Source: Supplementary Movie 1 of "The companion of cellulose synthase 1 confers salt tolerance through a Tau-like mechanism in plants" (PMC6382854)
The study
The authors examine how the Arabidopsis protein CC1 (COMPANION OF CELLULOSE SYNTHASE 1), a microtubule-associated component of the cellulose synthase complex, interacts with microtubules, using purified proteins and living seedlings.

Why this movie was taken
Electron microscopy gave only static views, so a purified system was filmed by TIRF microscopy. There are no cells. Rhodamine-labelled, taxol-stabilised microtubules (magenta) are held on a coverslip by anti-tubulin antibody. The His-tagged cytosolic N-terminal part of CC1 (CC1ΔC223, residues 1-120), made in E. coli and labelled with the green dye CF488A, was added for 30 s, then unbound protein was washed out. Only a small fraction of the protein carries dye (degree of labelling 0.11, then mixed 1:4 with unlabelled protein). Panels, left to right: microtubules, CC1ΔC223-CF488A, merge. Recorded at 10 frames per s; the printed clock runs from 0.0 to 49.9 s. Scale bar 5 µm. It is not stated whether the microtubule channel was refreshed in every frame.

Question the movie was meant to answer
Where is the labelled CC1 fragment relative to the microtubules, and how does it behave over time?

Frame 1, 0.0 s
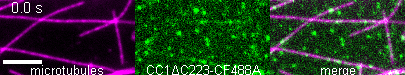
In plant cells, CC1 spans the plasma membrane as part of the cellulose synthase complex, and its disordered cytosolic N-terminus binds cortical microtubules. It helps to sustain both the microtubule array and cellulose synthesis under salt stress (PMC13622584). Here that link is reduced to two parts: the N-terminal fragment and taxol-stabilised microtubules fixed to glass. Without membrane, synthase or motor protein, any movement of the fragment along the lattice would most likely be thermal diffusion. The movie can therefore test whether CC1 holds one site, slides or lets go. With unbound protein washed out, released molecules should seldom be replaced from solution.

At 0.0 s, the CC1 fragment already occupies parts of the lattice: in the merge, spots and fainter patches of CF488A lie along several microtubules, including the steep one, and a weak line of signal follows the long, nearly horizontal one. Other bright spots sit in gaps more than 1 µm from any filament, so some protein is probably stuck to the glass. These offer an internal comparison for movement on microtubules. Only about 2% of the molecules should carry dye, so dark stretches may still hold CC1, and a bright spot could be several molecules. One frame shows location, not mobility.

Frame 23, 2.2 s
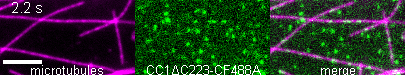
The CC1 fragment stays on the microtubules but moves along them within tenths of a second. On the long, nearly horizontal microtubule, labelled protein forms a brighter broken line at 0.4 s, with its main patches about 3 µm apart. The patches draw together, one from each side, until by 0.7 s most signal is a short streak. By 1.4 s part of it leaves again, shifting about 1.5 µm away from the main crossing by 2.0 s while the rest stays put, so separate spots remain at 2.2 s. Opposite moves on one lattice fit weakly held molecules diffusing, not transport, which would carry them one way. The patches overlap as they meet, so I cannot say which molecule left, and dye blinking could contribute.

The glass-bound protein behaves differently. One spot between filaments keeps its place throughout, though its brightness varies, and another appears by 1.1 s and then stays put. A third disappears and returns at the same place, which suggests blinking or a reused sticky site. New spots could be late arrivals after washout or dyes recovering from a dark state.

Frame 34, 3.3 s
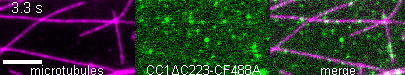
The CC1 fragment gathers on the short, steep microtubule below the filament crossing and slides along it. Between about 2.2 and 2.5 s the brightest patch shifts roughly 1 µm away from the crossing, joining signal already lower down. It then wanders over about half a micrometre, a little back toward the crossing at 2.9 s and outward at 3.1 s. At 3.3 s it lies stretched along the filament, with a second lump nearer its lower end. Reversals within a few tenths of a second are expected for thermal diffusion along the lattice rather than directed transport. The uneven brightness and several simultaneous patches suggest several labelled molecules, meeting by chance or arriving from solution, so I cannot assign one path to one molecule.

Between filaments, one glass-stuck spot stays in place while another, present through 3.1 s, has faded at 3.3 s, perhaps by blinking or release. A third is bright only at 2.9 s, consistent with brief landing. The stuck spots keep their positions, so stage drift cannot explain the shift. The microtubule image itself does not test this, because it is the same picture throughout.

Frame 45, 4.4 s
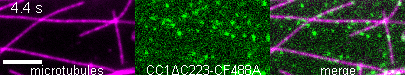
The CC1 fragment keeps redistributing on the steep microtubule. Its signal forms two lumps at 3.5-3.7 s, spreads into a streak about 2 µm long at 3.8-4.0 s, then shrinks to one compact patch nearer the crossing by 4.4 s. The weight of the signal shifts roughly 1 µm up the lattice in about a second. Diffusion can cover that distance, so this need not be transport. Probably several labelled molecules spread and partly overlapped, and the lower ones then detached, blinked or bleached. CC1 also leaves the main crossing along the long, nearly horizontal microtubule: a spot there at 3.5 s lies about 1.2 µm away by 4.1 s and is gone at 4.2 s, as a brief diffusive visit ending in release or blinking would look.

Glass-bound protein beside the steep microtubule gives a useful control: one dim spot about 1 µm away holds its position throughout, so stage drift cannot explain the shift. Another off-filament spot vanishes and returns at the same site, so blinking or repeated binding still complicates any count. The bright glass spot that had seemed stable is missing by 3.5 s, so sticking to glass is not always lasting.

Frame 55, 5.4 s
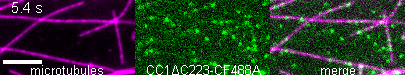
The CC1 fragment mixes short pauses with rapid redistribution. On the steep microtubule, the patch that had shifted toward the crossing does not continue that way: it stays about 2 µm short of it through 5.2 s, then by 5.4 s has moved slightly outward, with a second patch about 0.9 µm below. This argues further against directed transport. Another patch lies about 1.3 µm lower at 4.6-4.7 s and is gone by 4.9 s, probably by diffusion, release or blinking.

On the short oblique filament, a bright CC1 patch appears abruptly near the free end at about 4.6 s, by landing or dye recovery. It stays there to 5.4 s, moving only a few tenths of a micrometre while brightening, stretching along the lattice and dimming again. It can be followed from frame to frame, so this is protein that remains bound while jiggling along the lattice, as one molecule or a small group. Meanwhile, a row of spots decorates the upper arm of the long diagonal microtubule at 4.6 s and largely disperses by 4.9 s.

Glass-bound protein beside these filaments flickers at fixed sites, and one spot is bright only at about 5.1-5.2 s. Brief disappearance alone therefore cannot prove unbinding.

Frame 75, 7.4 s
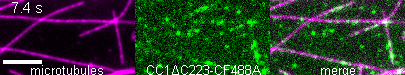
CC1 patches meet and part on the oblique filament, the clearest sign so far of movement both ways on one lattice. One patch drifts from near the free end toward the crossing. From about 5.6 s a second comes the other way, starting at the crossing. By 6.1 s they are only about 0.9 µm apart. They then separate, and by 7.4 s signal lies near the free end, midway and about 1 µm short of the crossing. Each patch travels 1 µm or more in about a second with no shared direction, as diffusion predicts. They overlap as they meet, so I cannot tell whether they pass or rebound.

On the steep microtubule, a streak about 2 µm long at 5.7 s dims at 6.1-6.2 s without vanishing. It tightens into a bright patch at 6.7 s, lies roughly 0.6 µm farther from the crossing at 7.1 s, and gives two patches about 1.6 µm apart by 7.4 s. Several molecules are probably present, and the outward shift reverses the earlier one.

The upper arm of the long diagonal microtubule gains a streak about 2 µm long by 7.4 s, and the crossing brightens. Glass-bound spots blink at fixed sites, without such movement.

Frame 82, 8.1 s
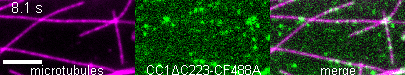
The CC1 fragment now shows both sides of weak lattice binding: fast redistribution in some places, holding in others. On the upper arm of the long diagonal microtubule, the 2 µm streak breaks into separate spots by 7.5-7.6 s. The spots shuffle along about 2-3 µm of the arm and still occupy it at 8.0-8.1 s, so CC1 redistributes there without clearing.

On the steep microtubule, the patch nearer the crossing almost vanishes at 7.5 s, and signal is strong again about 0.5 µm lower by 7.8 s. The patch near the far end dims, recovers, and is largely lost by 8.1 s. A new spot appears about 2 µm below the crossing at 7.9 s and stays put through 8.1 s. Recurring positions could be short pauses, blinking or protein stuck to glass under the filament, so not every change here is sliding.

CC1 signal persists at the main crossing, where overlapping lattices offer more binding sites. Another bright spot lies on the long horizontal microtubule, about 1.2 µm short of its junction with the diagonal. It has not moved since the start, so it is better read as immobile protein than as lattice-diffusing CC1. A glass-bound spot again disappears and returns in place at 8.0 s.

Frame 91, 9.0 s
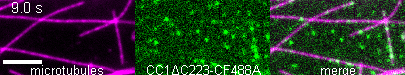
CC1 is concentrated at the filament crossing and on the steep microtubule below it, with held and mobile protein side by side. The crossing signal at 8.2 s draws out onto the steep filament at 8.4 s. By 8.7 s there are two spots, one at the crossing and one about 0.8 µm below, and the crossing spot then fades. The lower spot was already faintly present at 8.1 s and does not move, so a molecule landing or pausing at a fixed site while the crossing protein diffused away, detached or blinked explains this at least as well as sliding off the crossing.

On the diagonal's upper arm, signal moves roughly 1.4 µm toward the junction between 8.1 and 8.9 s, a likelier case of sliding. Farther down the steep microtubule, CC1 gathers into lumps and streaks about 1.5 µm long from 8.4 s onward, reshaping without steady movement toward either end. The spot 2 µm below the crossing keeps recurring in place, strengthening the case for a sticky site or slow binding there. On the oblique filament, another spot shifts only about 0.3 µm from 8.4 to 9.0 s. Nearby glass-bound protein flickers without spreading.

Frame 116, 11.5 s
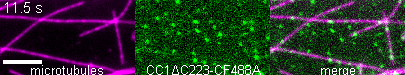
CC1 converges on the main crossing along two different microtubules. On the long, nearly horizontal one, a spot about 2.3 µm away at 9.7 s travels to the crossing by about 10.8 s. On the oblique filament, a second spot covers the last 1.3 µm to the crossing between 10.0 and 10.8 s, and the crossing brightens. Both can be followed from frame to frame, so sliding along the lattice explains this gathering better than new binding.

Other CC1 on the oblique filament goes the opposite way. A patch stretches along the lattice at 9.4 s, becomes several spots by 9.8 s and one broad patch by 10.7 s, and by 11.5 s lies about 0.8 µm closer to the free end. With molecules on one filament moving both ways, thermal diffusion fits and transport does not.

On the steep microtubule, the lower streak shrinks, re-forms by 10.2 s, disperses by 10.7 s and refills lower down. The spot about 1 µm below the crossing dims, returns in place and holds from 10.7 to 11.5 s, which favours a slow binding site or protein stuck to glass underneath. Off-filament protein again blinks without stretching.

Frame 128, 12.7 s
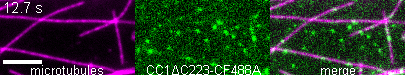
The CC1 fragment reverses direction on the oblique filament. The patch that had moved toward the free end shifts about 0.8 µm back toward the crossing by 11.9 s, appearing as a streak at 11.7 s, then stays within about 0.2 µm through 12.7 s while changing shape. Signal is present at each step, so this looks like bound protein diffusing rather than successive visits.

On the steep microtubule, CC1 moves both ways. A patch splits at about 11.1 s; one part goes outward to near the far end by 11.7 s, then comes back about 0.8 µm by 12.2-12.3 s as it dims. Another patch, about 2 µm below the crossing, shifts roughly 1 µm outward between 12.1 and 12.5 s, and at 12.7 s signal is strongest at the 2 µm position again. Several molecules diffusing independently would do this, though alternating binding or blinking at a preferred site could produce the last step.

A glass-bound spot about 1 µm from the oblique filament blinks repeatedly without shifting, so drift cannot explain these reversals.

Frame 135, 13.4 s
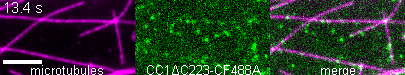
The CC1 fragment briefly spreads along almost the whole oblique filament. Its patch there stays within about 0.2 µm of one place until 13.0 s, though it dims at 12.9 s, and appears as two nearby spots by 13.2 s. At 13.3 s, a faint line nearly 4 µm long joins that region to a brightened crossing. By 13.4 s the line has broken into separate spots and the crossing has dimmed. One molecule diffusing on the lattice is unlikely to cover that length in 0.1 s, so the line probably comes from several weakly held molecules moving or binding at once.

On the steep microtubule, the spot about 1 µm below the crossing recurs near its earlier place, again favouring slow binding or protein stuck underneath. By 13.4 s a streak about 1 µm long brightens lower down, where signal was weaker at 13.3 s; local gathering, new binding or dye recovery could explain it.

The glass-bound spot beside the oblique filament dims, returns at 13.2 s and disappears without stretching. Another off-filament spot is bright only at 12.8 s.

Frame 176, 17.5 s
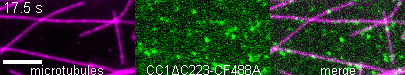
The CC1 fragment moves along microtubules while stuck protein stays put, and that contrast is the clearest evidence so far for lattice mobility. On the oblique filament, a patch lingers about 1.5 µm from the free end through 15.5 s and brightens and widens by 16.1 s. Most of it then travels about 1 µm toward the crossing by 17.1-17.5 s, leaving weaker signal behind, which is why it looks like a broken streak at 16.8 s. Bound protein can be followed through this without a clear break, so sliding explains it better than new arrivals, although the brightening suggests that another molecule joined.

On the diagonal's upper arm, a spot present from about 14 s wanders over roughly 1 µm, toward the junction by 15 s and back by 16-17 s, without leaving the lattice. On the steep microtubule, a spot about 3 µm below the crossing is held much of the time from 14.1 to 16.2 s, then lost. CC1 can therefore stay bound for seconds while diffusing slowly.

Two off-filament spots, each about 1 µm from the oblique filament, hold their positions from 14.1 to 17.5 s. Lattice signal has fallen only slightly, so CC1 either stays bound while moving or is replenished.

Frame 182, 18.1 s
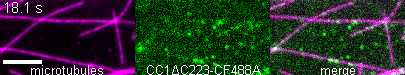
The CC1 fragment is loosely held in some places and lingers in others. On the steep microtubule, a broad patch about 1 µm long near the far end is bright through 17.6 s, largely lost by 17.8 s, back at 17.9-18.0 s, then gone at 18.1 s. Several labelled molecules probably diffuse, release and rebind there, though part of the patch lies beside the filament and may be blinking protein on glass.

By contrast, one spot midway along the oblique filament stays within about 0.1 µm from 17.5 to 17.9 s, and the spot about 1 µm below the crossing fades and returns in place, so pauses or preferred sites remain likely.

At the junction at the left ends of the long diagonal and lower microtubules, CC1 becomes concentrated by 17.8 s, after spots lay 1-2 µm along the lower filament; diffusion or new binding could explain this. That filament also gains a broken streak about 2 µm long by 18.1 s. An off-filament spot blinks without shifting.

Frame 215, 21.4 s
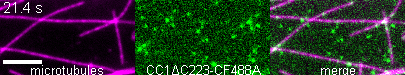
The CC1 fragment decorates a long stretch of the nearly horizontal microtubule, and part of it slides into the main crossing. A streak of spots about 2-3 µm long lies near that crossing at 19.2 s, and at 20.3 s a beaded line runs about 6 µm up to it. Most beads then weaken by 20.8 s, by release, blinking or spreading. But one, about 2.3 µm away at 20.2 s, moves steadily to the crossing by 21.3 s, and another stays near its place throughout. On the oblique filament, a spot also creeps about 1 µm toward the crossing from 18.1 to 21.4 s. The crossing brightens as these arrive, so its gathering is at least partly by diffusion along the lattice. Steady movement for about a second is not proof of transport, since CC1 elsewhere reverses.

A bright patch beside the diagonal-horizontal junction at 19.2 s has gone by 19.8 s. A patch that remains on the diagonal's upper arm flares into a short streak at 20.8 s, and the left-hand junction brightens by 21.4 s.

Glass-bound protein just beyond the oblique filament's free end stays within about 0.1 µm from 18.6 to 21.4 s, only varying in brightness, so this redistribution is not drift.

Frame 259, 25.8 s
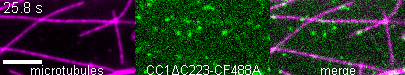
The CC1 fragment makes its longest traceable excursions so far while the main crossing empties and refills. On the oblique filament, a spot close to the crossing is lost at about 22.0 s. From 22.7 s a spot about 1.6 µm from the crossing slides roughly 1.6 µm toward the free end by 25.2 s, then sits and brightens there by 25.8 s, so this patch arrives by sliding rather than landing. It may be the molecule lost at 22.0 s, but the gap prevents a link.

On the diagonal, a spot that had lingered on the upper arm runs about 2 µm outward from 22.6 to 23.3 s, turns, and returns more than 4 µm to reach the junction by 24.3 s. A second spot moves outward and is lost at that arm's end by 25.1 s. Such fast reversals fit diffusion, with mobility differing between molecules or moments.

The crossing is dim from about 22.4 to 23.6 s, bright at 24.0-25.6 s and dim again at 25.8 s. The steep microtubule glows near its far end at 24-25 s and then clears. The spot 1 µm below the crossing recurs within about 0.1 µm throughout, again suggesting a fixed site. Glass-bound protein about 0.8 µm from the steep microtubule also stays put.

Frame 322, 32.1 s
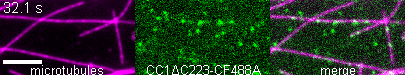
The CC1 fragment gives its clearest single-spot reversal so far. On the steep microtubule, an isolated spot appears about 3.2 µm below the crossing at 29.6 s, slides about 1.5 µm toward it by 30.6 s, then turns back and lies near 2.8 µm at 32.1 s. It is visible in every frame and nothing else lies near its path, so this is very likely one molecule or one small cluster diffusing without letting go.

On the long, nearly horizontal microtubule, a compact bright patch holds its place within a few tenths of a micrometre from 28.8 s. A second patch appears about 1.3 µm away at 29.2-29.4 s and approaches it, making the two-lobed streak at 30.0 s; the two then stand about 1 µm apart. Separate spots farther toward the crossing are joined by more from 30.6 s, so the wider spacing at 32.1 s comes from different molecules rather than one patch spreading.

The patch on the oblique filament persists about 1-1.5 µm from the free end, flickering but not lost. The spot 1 µm below the crossing keeps its place, again suggesting a fixed site. Two glass-bound spots just below the horizontal microtubule stay within about 0.1 µm from 26.8 s onward, and a third blinks in place.

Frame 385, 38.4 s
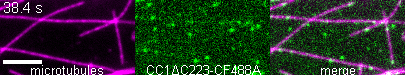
A CC1 fragment makes the longest run so far, through the junction of two microtubules. On the long, nearly horizontal microtubule, a spot on the main-crossing side of the diagonal junction, about 1 µm from it at 35.0 s, passes through by 36.8 s. It pauses from 37.2 to 37.8 s about 1.2 µm beyond, then runs on. By 38.4 s it has covered about 4 µm. Two mobile spots overlap at about 35.4-35.6 s, so which one runs on is uncertain. The run is one-way for three seconds, but no motor is present, and CC1 elsewhere moves both ways, so a rapidly diffusing molecule is the likelier cause.

The pause falls at a site that was already occupied. An immobile spot lies there from about 32.4 to 35.7 s, flaring at 34.2 s after a mobile patch returned to it. So the signal there at 37.4 s is mostly the visitor, although a hand-over between molecules cannot be excluded.

The lower microtubule gains two patches at 36.3 s; one shifts about 0.6 µm and then holds, dimming by 38.4 s. On the oblique filament, a patch slides about 0.7 µm toward the crossing near 37 s, and signal gathers near the crossing. A glass-bound spot about 1.8 µm below the horizontal filament holds its position from 33.2 s onward, excluding drift.

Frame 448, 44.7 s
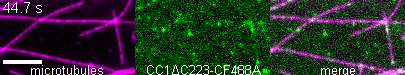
The CC1 fragment still binds and slides late in the recording. On the steep microtubule, a spot about 2.7 µm below the crossing at 41.0 s moves outward to about 4 µm by 41.6 s, turns, and runs back some 3 µm, reaching the immobile spot about 1 µm below the crossing at 43.0 s. It can be followed through the turn, so the positions at 41.6 and 42.6 s belong to one molecule or small cluster. A separate spot appears about 2.8 µm below at 43.2 s, drifts slightly outward and is gone by 44.0 s, by release, blinking or bleaching. At 44.6-44.7 s a streak over 1 µm long lies next to the crossing.

On the oblique filament, a compact patch at 38.4 s spreads into a streak at 39.3-39.4 s. It then lies about 0.8 µm nearer the free end at 40.5 s, back toward the crossing at 42-42.8 s and outward again by 43.4 s. It fades at 44.7 s. Reversals like these fit diffusion, though a few dark gaps mean that successive visits cannot be wholly excluded.

Near the far end of the steep microtubule, by contrast, a spot recurs within about 0.1 µm, probably at a slow binding site or from protein stuck beneath. Glass-bound spots on both sides flicker in place.

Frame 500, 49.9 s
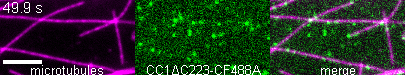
The CC1 fragment still occupies and moves on the lattice as the recording ends, so 50 s after washout has not emptied the microtubules. On the steep microtubule, the streak next to the crossing is gone by 45.6 s. A patch about 2.7 µm below the crossing at 46.2 s shifts to about 2.1 µm and stays there until 47.4 s. After a dark gap, signal lies near 2.7 µm at 48.2-48.5 s and is then lost. Slow diffusion with blinking followed by release would produce this, though separate visits could mimic it. Meanwhile the spot about 1 µm below the crossing stays almost exactly in place through 49.9 s, again favouring an immobile molecule. On the oblique filament, the patch near the free end reappears in place and flickers.

CC1 also lies near the main crossing and the diagonal-horizontal junction at the end. But a bright spot about 0.9 µm from that junction, against the diagonal's upper arm, has not moved since about 45.5 s, so part of this signal is held or glass-stuck protein.

Glass-bound protein about 0.6 µm from the steep microtubule stays put from 45.6 to 47.3 s, then vanishes. One off-filament spot looks elongated at 48.2 s and double at 49.9 s, probably two neighbouring stuck molecules, so elongation alone is weak evidence for diffusion.

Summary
In plant cells, CC1's cytosolic N-terminus links the membrane-embedded cellulose synthase complex to cortical microtubules. Here that fragment binds bare microtubules without membrane, synthase or motors. Labelled CC1 already decorates the lattice at 0.0 s, and its signal above background is almost unchanged at the end, despite washout. In between it slides. On the oblique microtubule, two patches approach and separate (5.6-7.4 s), and signal can be followed without a gap longer than 0.2 s from 4.6 to 22.0 s. On the steep one, an isolated spot moves 1.5 µm toward the crossing and back (29.6-32.1 s), and another goes out and returns (41.0-43.0 s). On the horizontal one, a spot runs about 4 µm through a junction (35.0-38.4 s). Such movements, in both directions, fit thermal diffusion. Other spots never move and only flicker, both on the glass and at a few places on filaments. These fixed spots shift by less than 0.1 µm over 50 s, so drift is excluded. The microtubule picture is one still image and cannot show whether filaments moved.

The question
Answered for location and behaviour, partly for kinetics. The CC1 fragment lies along the microtubules, with some protein on the glass between them. It diffuses along the lattice: frame-by-frame tracks reverse, and while signal spreads along steep, diagonal and oblique filaments within a few tenths of a second, it shows almost no net shift either way. Stuck spots analysed the same way mostly do not spread. Slower tracks give roughly 0.1-0.3 µm²/s, and a few runs are faster (9.7-10.8, 22.6-24.3 and 35-38 s), so mobility varies. There is no consistent transport. Tracks last from a few to many seconds, so CC1 often stays bound while moving, although some spots vanish within a second. Because spots overlap and blink, long tracks could include hand-overs between molecules, and I cannot give a true dwell time or separate release from dark states.

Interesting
First, lattice signal persists while the stuck spots together lose about a third of theirs. CC1 clearly can stay bound for seconds while diffusing, perhaps through several weak contacts, but new arrivals are also visible, so both retention and rebinding probably contribute. Continuous flow, a non-blinking dye and mutation of individual binding motifs could separate these.

Second, CC1 repeatedly gathers where filaments meet, notably at the main crossing, and some of it slides in along the filaments (9.7-10.8 and 20.2-21.3 s). Averaged over the movie, however, junction signal is about what the overlapping lattices would add up to, or less, so there is no sign of special affinity for crossings. Display saturation limits this estimate. Testing whether CC1 bundles free microtubules would help.

Third, a few positions are held rather than visited: a spot about 1 µm below the main crossing arrives at about 8 s and stays within 0.1 µm, with only flickers, to the end. Protein stuck under the filament is the simplest explanation; a lattice defect or tight site is possible. Suspending microtubules above passivated glass and introducing defects would test this.

